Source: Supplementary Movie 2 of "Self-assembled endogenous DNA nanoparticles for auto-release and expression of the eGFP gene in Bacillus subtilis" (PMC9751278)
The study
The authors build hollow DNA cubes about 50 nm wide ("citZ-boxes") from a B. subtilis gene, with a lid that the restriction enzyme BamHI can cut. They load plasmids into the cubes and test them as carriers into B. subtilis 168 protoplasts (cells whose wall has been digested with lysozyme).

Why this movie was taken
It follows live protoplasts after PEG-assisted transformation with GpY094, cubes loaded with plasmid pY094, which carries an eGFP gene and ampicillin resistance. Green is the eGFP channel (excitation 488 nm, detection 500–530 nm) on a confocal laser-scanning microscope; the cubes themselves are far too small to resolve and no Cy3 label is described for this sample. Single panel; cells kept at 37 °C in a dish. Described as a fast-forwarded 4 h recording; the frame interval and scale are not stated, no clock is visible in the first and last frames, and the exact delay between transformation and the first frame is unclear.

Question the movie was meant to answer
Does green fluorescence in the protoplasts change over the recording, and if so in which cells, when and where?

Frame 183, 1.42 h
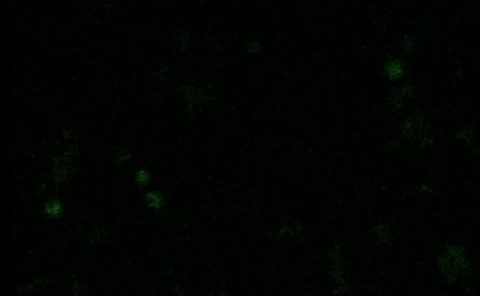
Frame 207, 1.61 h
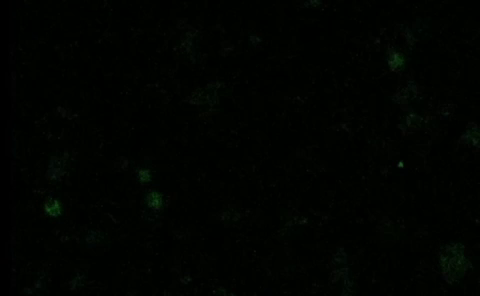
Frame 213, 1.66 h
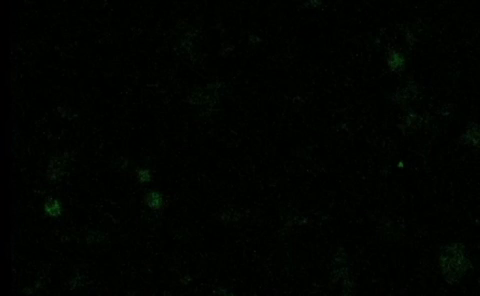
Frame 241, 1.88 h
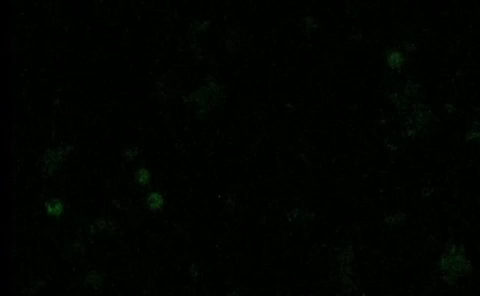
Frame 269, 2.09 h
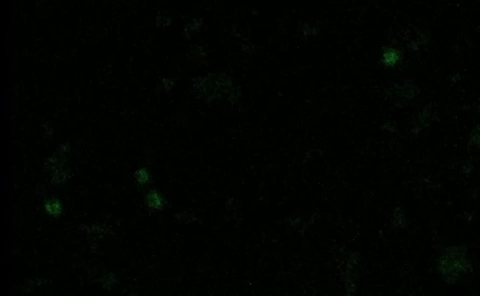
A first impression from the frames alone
Recurring off-centre dark compartment, with ring-like outlines late in the movie. Seen: the dark area returns to the same part of each cell across independent scans and looks deeper later, when the pair's upper cell also looks ring-like. Random grain would not repeat in place. Soluble eGFP normally fills bacterial cytoplasm, so its exclusion from a large region is unusual. Known: vacuoles form in greatly enlarged bacterial protoplasts, including B. subtilis (PMC7582836). Inference: a vacuole, a condensed nucleoid or an inclusion. A membrane-biased signal or a midplane section coming into focus could also give rings.

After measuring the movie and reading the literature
Fixed dark pockets inside green bacterial protoplasts
In two of the four bright wall-less bacteria a dim pocket stays on the same side of the cell in 16 of 17 scans; what it is was not tested, and its apparent deepening late in the movie cannot be separated from a change in image sharpness.

What these pockets are was not tested: the recording has no membrane or DNA stain, no z-stack and no untransformed comparison, and no second cell movie exists. What follows rests on four bright cells in one field and 17 distinct scans; the 513 frames are those scans held and re-encoded.

In 2 of the 4 cells, the left one and the lower one of the pair, the green signal has a dim pocket that keeps its place. It lies within 30 degrees of the same direction, and below 0.75 of the cell mean, in 16 of 17 scans in each cell. Uniform discs with matched grain did not reproduce the fixed direction or the depth, and background texture hardly carries over between scans. The pocket is there from the first frame, earlier than the first reader reported. The other two cells meet the same criterion in only 3 and 4 of 17 scans.

One result spoke against this. All four mean directions lie on the left or upper-left side, which a shared imaging asymmetry could cause (p about 0.045, n = 4). After removing the pattern common to the other three cells, the left and lower cells still repeat between odd and even scans (0.91 and 0.96). The upper-right cell shares its pattern with the others and is left out of the claim.

The late rings are weak. A core darker than the rim occurs in 5 of 17 scans of the left cell, all from frame 340, and in none of the pair's upper cell. The lower cell stays C-shaped without a closed rim. The pockets deepen, but with edge sharpness held constant no cell has a significant trend. The lower cell is borderline (p = 0.051), and blur explains it only in part, so growth is neither shown nor excluded.

My leading reading for these two cells is a vacuole or membrane infolding (about 0.5). The nearest paper opened, PMC7264237, cites vacuoles in B. subtilis protoplasts and shows that those of E. faecalis exclude a fluorescent protein. Eight-fold support is lacking: the known cells are mostly larger and cultured longer. In Kitasatospora protoplasts eGFP-poor areas were internal membranes. A nucleoid, an inclusion or a dented cell remains possible. The source of the green is itself uncertain, since cells are green at frame 1 while the paper's 0 h panel is dark.

The paper's text does not mention pockets, though some cells in Figs. 7a and 8a show them; Fig. 6 shows colonies only. New here is only the persistence in two small cells. The deciding test is membrane and DNA dyes with a fluid-phase tracer in z-stacks from time zero.

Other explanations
1. Condensed or off-centre nucleoid (about 0.2). For: one fixed eccentric dark zone fits; DNA as well as membrane can lower cytoplasmic fluorescence. Against: about 40% below the cell mean despite blur is deep for exclusion of a small protein (inference). EGFP sits directly after AsCpf1 on the map; a large fusion would change this expectation either way. Needs a DNA dye; not available.
2. Inclusion, attached debris, or a dented/crescent cell (about 0.2). For: C-shaped lower cell without a rim. Against: closed-looking holes in some Fig. 8a cells. Needs matched transmitted light or a z-stack; not available.
3. Green that is not soluble eGFP (about 0.1, overlapping the others). For: cells green at frame 1, while the paper's 0 h panel is dark. Against: untransformed control near zero in green; a purely membrane signal should give symmetric rings.
4. Shared imaging asymmetry (below 0.1 for the left and lower cells; open for the upper-right). For: all four mean directions within 80 deg. Against: pattern survives removal of the other cells' mean; no consistent sector-to-sector edge blur across cells.
5. Noise or codec (below 0.03).

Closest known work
Nearest: PMC7264237 (opened by keyword passages). Same: vacuoles in wall-less bacteria, cited for B. subtilis protoplasts, and excluding soluble BFP in E. faecalis. Differs: images are E. faecalis and L. amnigena, enlarged with penicillin for 20-144 h. What is left as new: only that a place-fixed dark pocket lasts through a 4 h recording in 2 small B. subtilis protoplasts after DNA-box transformation, identity unknown.
PMC9500057 (opened): Kitasatospora L-forms have internal vesicles devoid of eGFP that can hold external DNA; in protoplasts, eGFP-poor areas were internal membrane structures. Differs in organism; no cargo seen here.
PMC7582836 (opened): review; B. subtilis among enlarged vacuolated cells, endocytic origin suggested; protoplasts exceed 15 um, against roughly 4 um here by eye from the Fig. 8 scale bar (the movie has no scale).
PMC10963365 (opened): hollow vesicles by invagination in Exiguobacterium protoplasts.
PMC10813599 (opened): EGFP in B. subtilis L-forms; no fixed eGFP-free pocket in the passages read.
PMC7590531 (abstract only): vacuole formation needs DNA replication in E. faecalis protoplasts.

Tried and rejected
Noise alone and scan carry-over: rejected. Shared pattern: suspected because all four directions cluster (p about 0.045), rejected for the left and lower cells after removing the other cells' mean, not for the upper-right. Deepening independent of sharpness: no cell significant, lower cell p=0.051. Blurring the last four scans to match early edges moved left asymmetry from 0.43 to 0.71 (early 0.68) but lower only from 0.52 to 0.60 (early 0.71), so blur does not fully account for the lower cell; the match is crude because averaging softens edges. The upper cell has a direction better than chance (0.55, null maximum 0.50) but fails the depth criterion in 14 of 17 scans. The search was limited to 0.6 of the radius and often reached it, so the radial position is a lower bound. The other movie is an animation.

